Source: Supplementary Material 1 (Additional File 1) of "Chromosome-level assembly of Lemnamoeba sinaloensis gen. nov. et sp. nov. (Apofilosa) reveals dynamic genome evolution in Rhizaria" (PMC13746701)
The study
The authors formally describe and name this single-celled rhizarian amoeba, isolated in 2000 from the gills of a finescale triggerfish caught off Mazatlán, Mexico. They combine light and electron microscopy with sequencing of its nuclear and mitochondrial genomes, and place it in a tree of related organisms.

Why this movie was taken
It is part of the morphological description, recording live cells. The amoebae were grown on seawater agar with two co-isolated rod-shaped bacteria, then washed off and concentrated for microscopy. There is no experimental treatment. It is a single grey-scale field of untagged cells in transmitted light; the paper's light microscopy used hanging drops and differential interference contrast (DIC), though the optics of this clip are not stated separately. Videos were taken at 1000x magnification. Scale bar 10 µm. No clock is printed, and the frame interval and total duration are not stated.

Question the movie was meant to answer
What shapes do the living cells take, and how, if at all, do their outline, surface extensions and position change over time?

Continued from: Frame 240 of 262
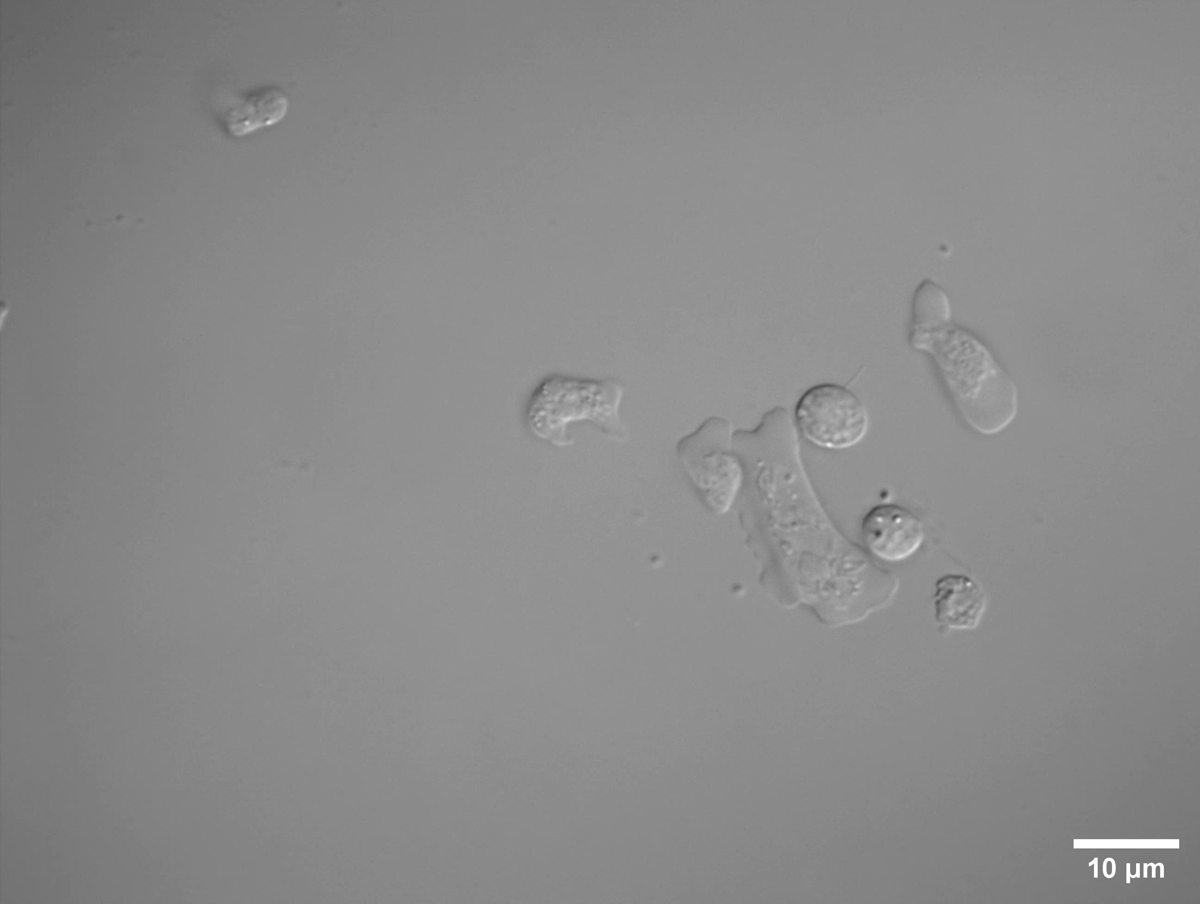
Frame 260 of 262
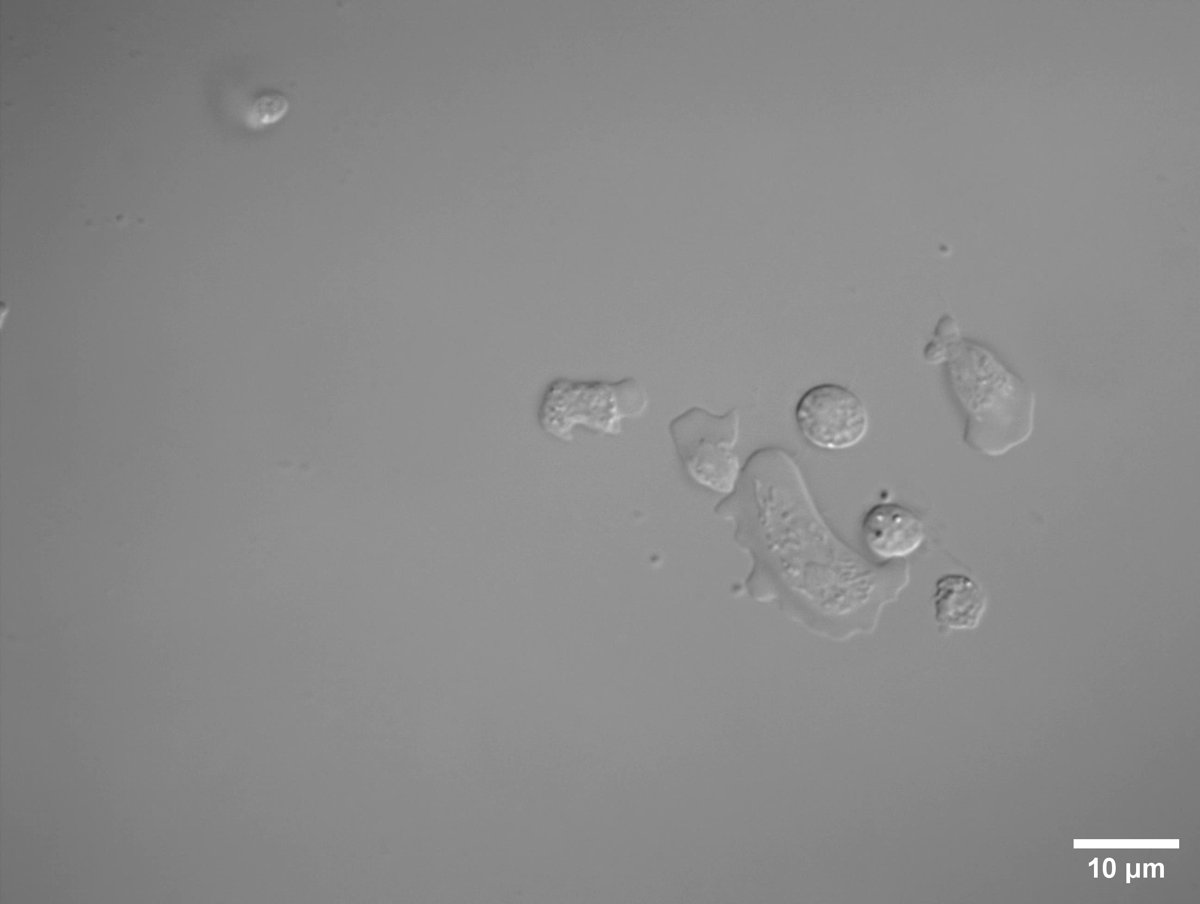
The central amoeba is resorbing its failed lobe as a true tail, supporting the idea that knobs can be leftover fronts. The tail tip is drawn in by about 3.5 µm and crumples into two small, clear beads, probably slack membrane and cortex left as contraction empties it; the front advances about 2 µm and turns from a smooth cap into an angular sheet.

The flattened mass rounds and withdraws its rear by about 4 µm, while its clear veil spreads in scalloped points along the outer flank and the lower end. The small cell fans into two corners with a concave edge as its rear follows by about 2 µm. The neighbour replaces its two points with a rounded lobe, reaching about 2 µm farther as its rear follows by 1 µm, so it keeps its older direction.

The distant cell shrinks to a small sharp region beside a blur, probably tilting off the focal plane. The round cells have neither spread nor divided, so their state remains unresolved.

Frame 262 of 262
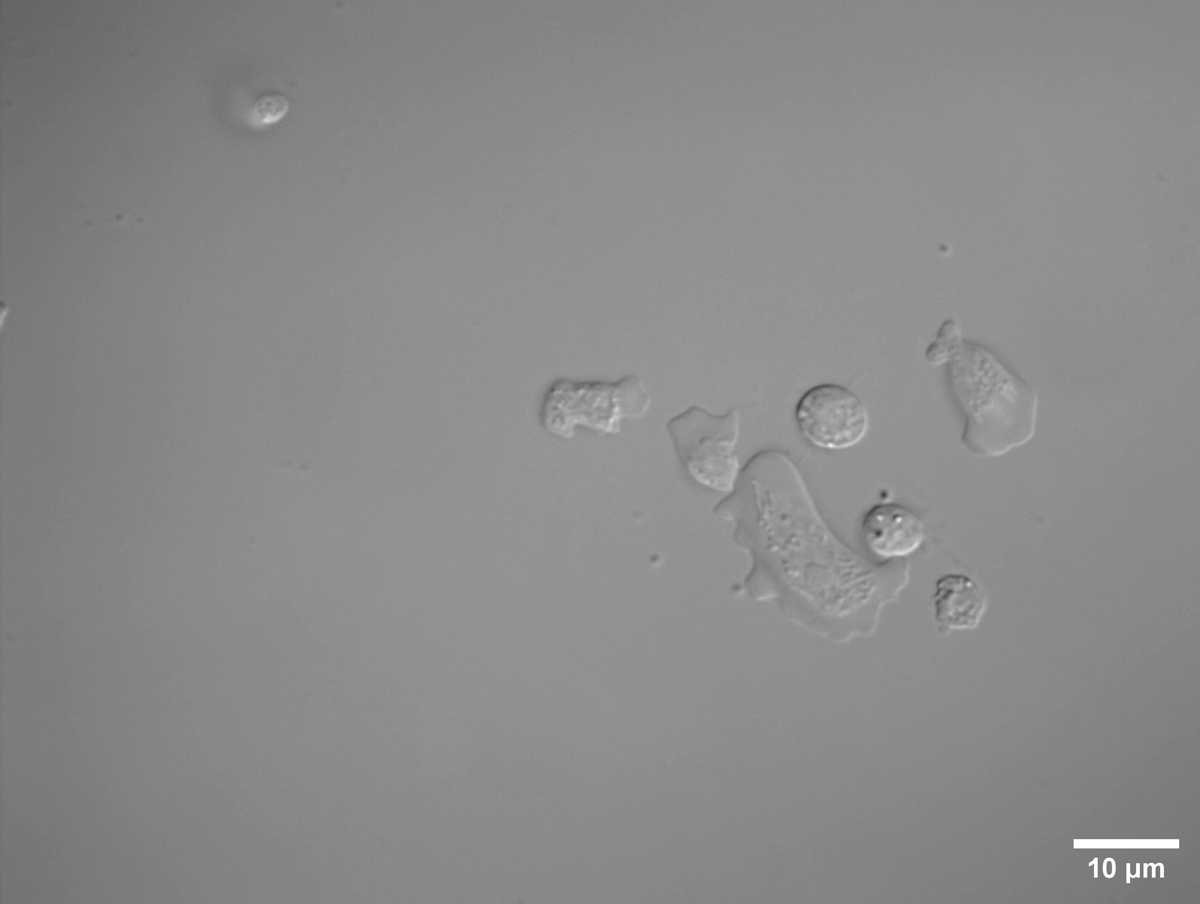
The amoebae simply continue the crawling already under way: over these last two frames no cell switches polarity, and every shift is a fraction of a micrometre. The central amoeba draws its beaded tail in by about 0.5 µm as its angular front gains slightly less, and the flattened mass pulls its rounded rear in by about 0.3 µm. The neighbour's clear lobe turns from rounded to faintly angular while its rear creeps after it, probably as actin and adhesion become uneven along that edge. The small cell's leading corner also edges outward.

Across the movie, the crawling cells advance on broad hyaline lobes or sheets, switch between spiked, forked and rounded fronts, and retract knobbed or thread-trailing rears. Only fine strands were seen, never a branching pseudopodial network. The flattened mass is most simply a single amoeba: it moves as one body, and one nucleus-like body travelled through its waist and later toward its new front. The compact cells never crawled, although the lower round one was pushed up to about 3 µm aside and back by the mass, so whether they are resting, dividing or weakly attached remains unknown.

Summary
These wall-less amoebae crawl by extending granule-free hyaline lobes or sheets, filling them with granular cytoplasm and retracting the rear. Actin assembly, cortical contraction and controlled adhesion probably drive this, but nothing here labels them. The movie has no clock and many frames nearly repeat, unevenly, so frame numbers give order, not speed. By frame 31 the central amoeba turns protrusion into travel, and by frame 71 it has drawn its knobbed rear into a compact triangle. It spreads a spiked, lobed sheet (frame 128) and forks into a V (frame 199). One lobe then wins and the other becomes a beaded tail (frames 219–262), leaving the cell about 25 µm from its start. The flattened mass passes a nucleus-like body through its waist (about frames 45–60), withdraws its lower strip and repolarises (frames 112–145), stretches between two fronts (frame 199), then contracts one end and fans out the other. It and the neighbour each shift about 13 µm. The small cell reverses polarity (frames 181–240). The two round cells and the granular cell beside the mass stay compact.

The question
The movie answers this partly. It shows clearly that live cells can be spherical, triangular, elongated, forked or fan-shaped, and that single cells switch between forms (frames 1, 71, 128, 199 and 262). Their extensions include broad clear lobes, scalloped sheets, short points, rear knobs and fine strands. The central amoeba, the flattened mass and the neighbour shift by about 13–25 µm and the distant cell by about 5 µm, while the compact cells do not crawl and particles hold position. It does not give speeds, identify the strands as pseudopodia or retraction fibres, or explain the compact state. Focal shifts hide thin structures, and few cells were filmed, so rarer forms could be missed.

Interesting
First, a losing front becomes the tail (frames 199–262). Fronts may compete for cytoplasm or polarity signals, but in Dictyostelium pseudopods stop according to their own size and age rather than their rivals [PMC7725310], so the loser may simply have stalled. I am confident of the sequence, in one cell, but not of the cause. Live actin and myosin reporters, with inhibitors, could test it.

Second, the lower round cell shifts about 3 µm (frames 45–115) while the mass's strip lies along one side, then moves back about 2 µm as the strip withdraws and a lobe spreads on the other side (frames 115–150). The return comes before the mass lets go (frame 199), so pushing by the mass explains both movements without an elastic tether; confidence is moderate. Z-stacks, or cutting the nearby thread with a laser, would help.

Third, the flattened mass covers four to five times the small cell's area and about 2.6 times the central amoeba's, yet moves as one body with a single nucleus-like body that crosses its waist. That favours one large or thinly spread amoeba over a cluster or a multinucleate cell; confidence is moderate, because nuclei out of focus could be missed. DNA staining and volume measurements could settle it.

